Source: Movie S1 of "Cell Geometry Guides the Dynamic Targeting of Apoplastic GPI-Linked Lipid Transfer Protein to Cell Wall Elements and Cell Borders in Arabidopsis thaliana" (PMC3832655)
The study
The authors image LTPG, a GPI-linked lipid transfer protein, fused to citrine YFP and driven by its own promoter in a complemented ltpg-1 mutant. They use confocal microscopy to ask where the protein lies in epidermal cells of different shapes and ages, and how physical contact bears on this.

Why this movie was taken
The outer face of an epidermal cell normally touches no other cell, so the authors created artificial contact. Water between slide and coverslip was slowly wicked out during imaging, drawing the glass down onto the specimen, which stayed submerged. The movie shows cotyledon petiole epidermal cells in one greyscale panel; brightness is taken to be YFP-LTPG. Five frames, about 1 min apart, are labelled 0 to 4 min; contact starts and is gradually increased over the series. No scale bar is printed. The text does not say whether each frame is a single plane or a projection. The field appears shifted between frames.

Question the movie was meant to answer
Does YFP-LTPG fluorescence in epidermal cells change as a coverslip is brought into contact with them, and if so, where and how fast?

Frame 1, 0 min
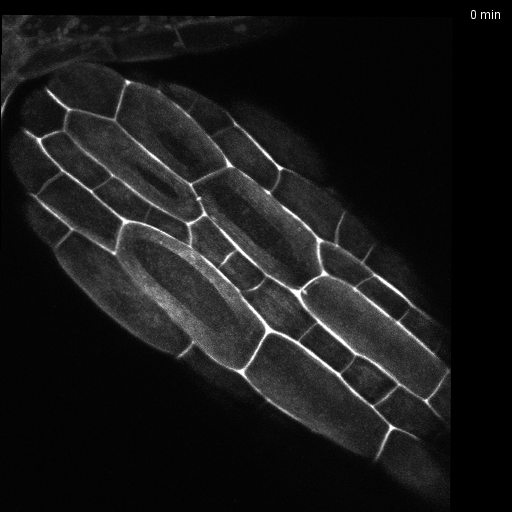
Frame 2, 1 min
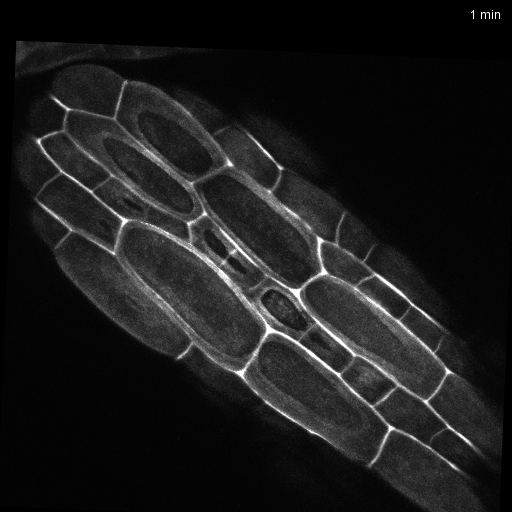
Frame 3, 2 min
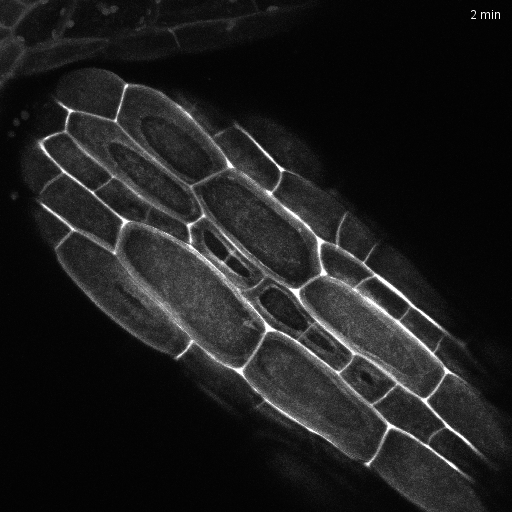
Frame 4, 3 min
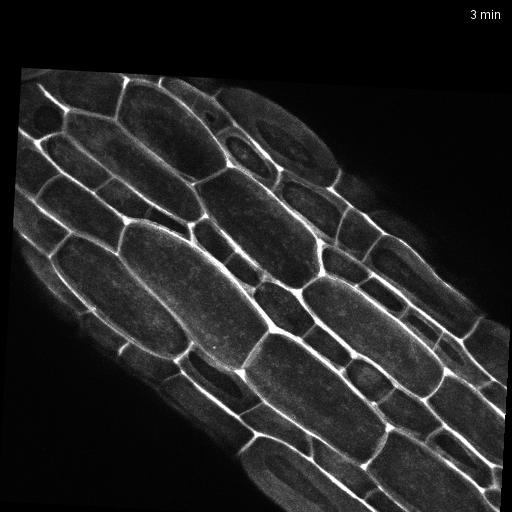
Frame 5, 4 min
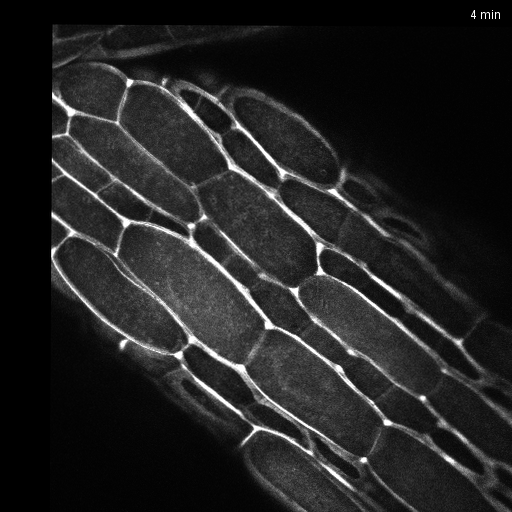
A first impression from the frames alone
Transverse walls fade while long walls stay bright. From 3 to 4 min many cross walls and some large-cell end walls become thin and faint, although adjoining long walls and junctions stay bright. Both short files and large cells show it, so wall age alone is a poor explanation. Inference: compression of a cylindrical organ could load or tilt walls according to direction, or LTPG could drain from transverse to longitudinal borders. Transverse walls could also sit lower than the imaged plane.

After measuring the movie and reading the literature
Cross walls lose label when cells are pressed
In one pressed leaf stalk, the glow of a wax-carrying protein fell markedly on 15 of 21 walls crossing the stalk but on only 1 of 16 long walls, mostly at one end; the paper's own figure shows part of this, and a change of imaging depth could produce it.

What cannot be tested comes first: this movie has one colour, five frames and no depth or membrane reference, so brightness loss cannot be separated from loss of protein. The cause is untested.

LTPG lies between cell membrane and wall and forms a bright ridge over borders between epidermal cells. From 3 to 4 min, as glass presses on the petiole, 15 of 21 traced transverse walls fell below 0.7 of their contrast, against 1 of 16 long walls. Medians were 0.43 and 1.03. A second measure gave 14 of 21, and an off-wall null read about 8-10 units against about 60 on walls. Background did not fall. Large-cell end walls are included: 4 of 7.

Two results narrow the claim. The difference belongs to the lower-right half (13 of 14 transverse, 1 of 8 long); in the upper-left half it is absent (2 of 7 and 0 of 8, p=0.40). And it is not strictly a last-minute event: 9 of 21 transverse walls dipped below 0.7 in an earlier step, with two falling at every step.

The leading reading, by a small margin, is depth or tilt (about 45%). The paper's depth plots show LTPG label dropping to roughly 20-30% within a few micrometres down a wall, enough to give the observed loss, and total signal rose at one end of the organ while falling at the other. Against it, the same depth plots predict that long walls should dim too, unless pressing had forced label down them, as Figure 4E and the text suggest can happen. My shape proxy for depth was inconclusive (p=0.11), and contact-like rims on flank cells suggest the glass plane is still sampled.

The authors' reading is nearly as likely (about 40%). Figure 3E, from this movie, shows cross walls of one small file fading, and its legend marks where clearings of neighbours cross their shared wall. Mid-wall loss with bright ends and early fading of S3 and S4 support it. Against it, I saw no matching gain in long walls or lower-right corners, though clipping limits that test, and most upper-left cross walls hold.

A true effect of wall direction is about 13%. In Figure 2G, without compression, plasmolysis dims long borders while cross walls stay visible, the opposite sense, so border types can differ for other reasons.

The core event is visible and partly described in the source paper (PMC3832655). What is additional is the count by wall direction and its regional gradient. A z-stack with membrane dye would decide.

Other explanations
1. Contact clearing crosses the shared cross wall and pushes label to corners and file edges: about 40%. For: the authors say so for marked walls in Fig 3E; S3 and T4 fall at every step as contact grows and S3, S4 dim early; mid-wall loss with bright ends; long walls rose 1.34 in 3 to 4. Against: in 4 to 5 no receiving pool is seen (long walls 1.03, lower-right junctions 0.91, two lower-right regional totals fall), although clipping weakens this; by eye upper-left cells are contacted early yet 5 of 7 of their cross walls hold. A crude contact-order proxy (flank brightness in frames 2-3) gave rho 0.01; it was not validated, so this null carries little weight.
2. A true effect of wall direction (loading or tilt in a pressed cylinder): about 13%. For: lower-right 13 of 14 transverse vs 1 of 8 long. Against: upper-left shows no difference (p=0.40), T5 holds, one orientation. Fig 2G (plasmolysis, flat labels only) shows long borders losing label while cross walls remain visible, and long borders returning on rinsing: borders can respond differently without compression, and in the opposite sense.
3. Bleaching, gain or contrast: about 2%; long walls and background hold.
Contributor: young cross walls carry less label (Figs 1H, S3), but 4 of 7 large-cell end walls fade too.

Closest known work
PMC3832655 (source, opened): same movie; cross-wall clearing shown for one file in Fig 3E. Left as additional: the 21 vs 16 wall count, large-cell end walls, and the regional gradient. PMC9145195 (opened at keyword passages): onion epidermis tissue mechanics differ between longitudinal and transverse stretching because of cell shape; same idea of direction dependence, but stretching rather than pressing, and the passages read concern stiffness, not protein position. PMC4449541 and PMC5013127 (search results only, not opened): indentation mechanics. Six searches returned no other paper on LTPG moving under contact.

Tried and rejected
Bleaching or gain change; blur; a tracing artefact (second measure and off-wall null agree); a simple dim-wall effect. Universal transverse fading: rejected (upper-left 2 of 7). My earlier statement that fading is confined to the last minute: withdrawn, since 9 of 21 transverse walls dipped below 0.7 in an earlier step. Drainage into long walls within the last minute: no gain seen, limited by clipping. Inconclusive: cross-wall length as a depth proxy (p=0.11) and flank brightness as a contact-order proxy (rho 0.01).

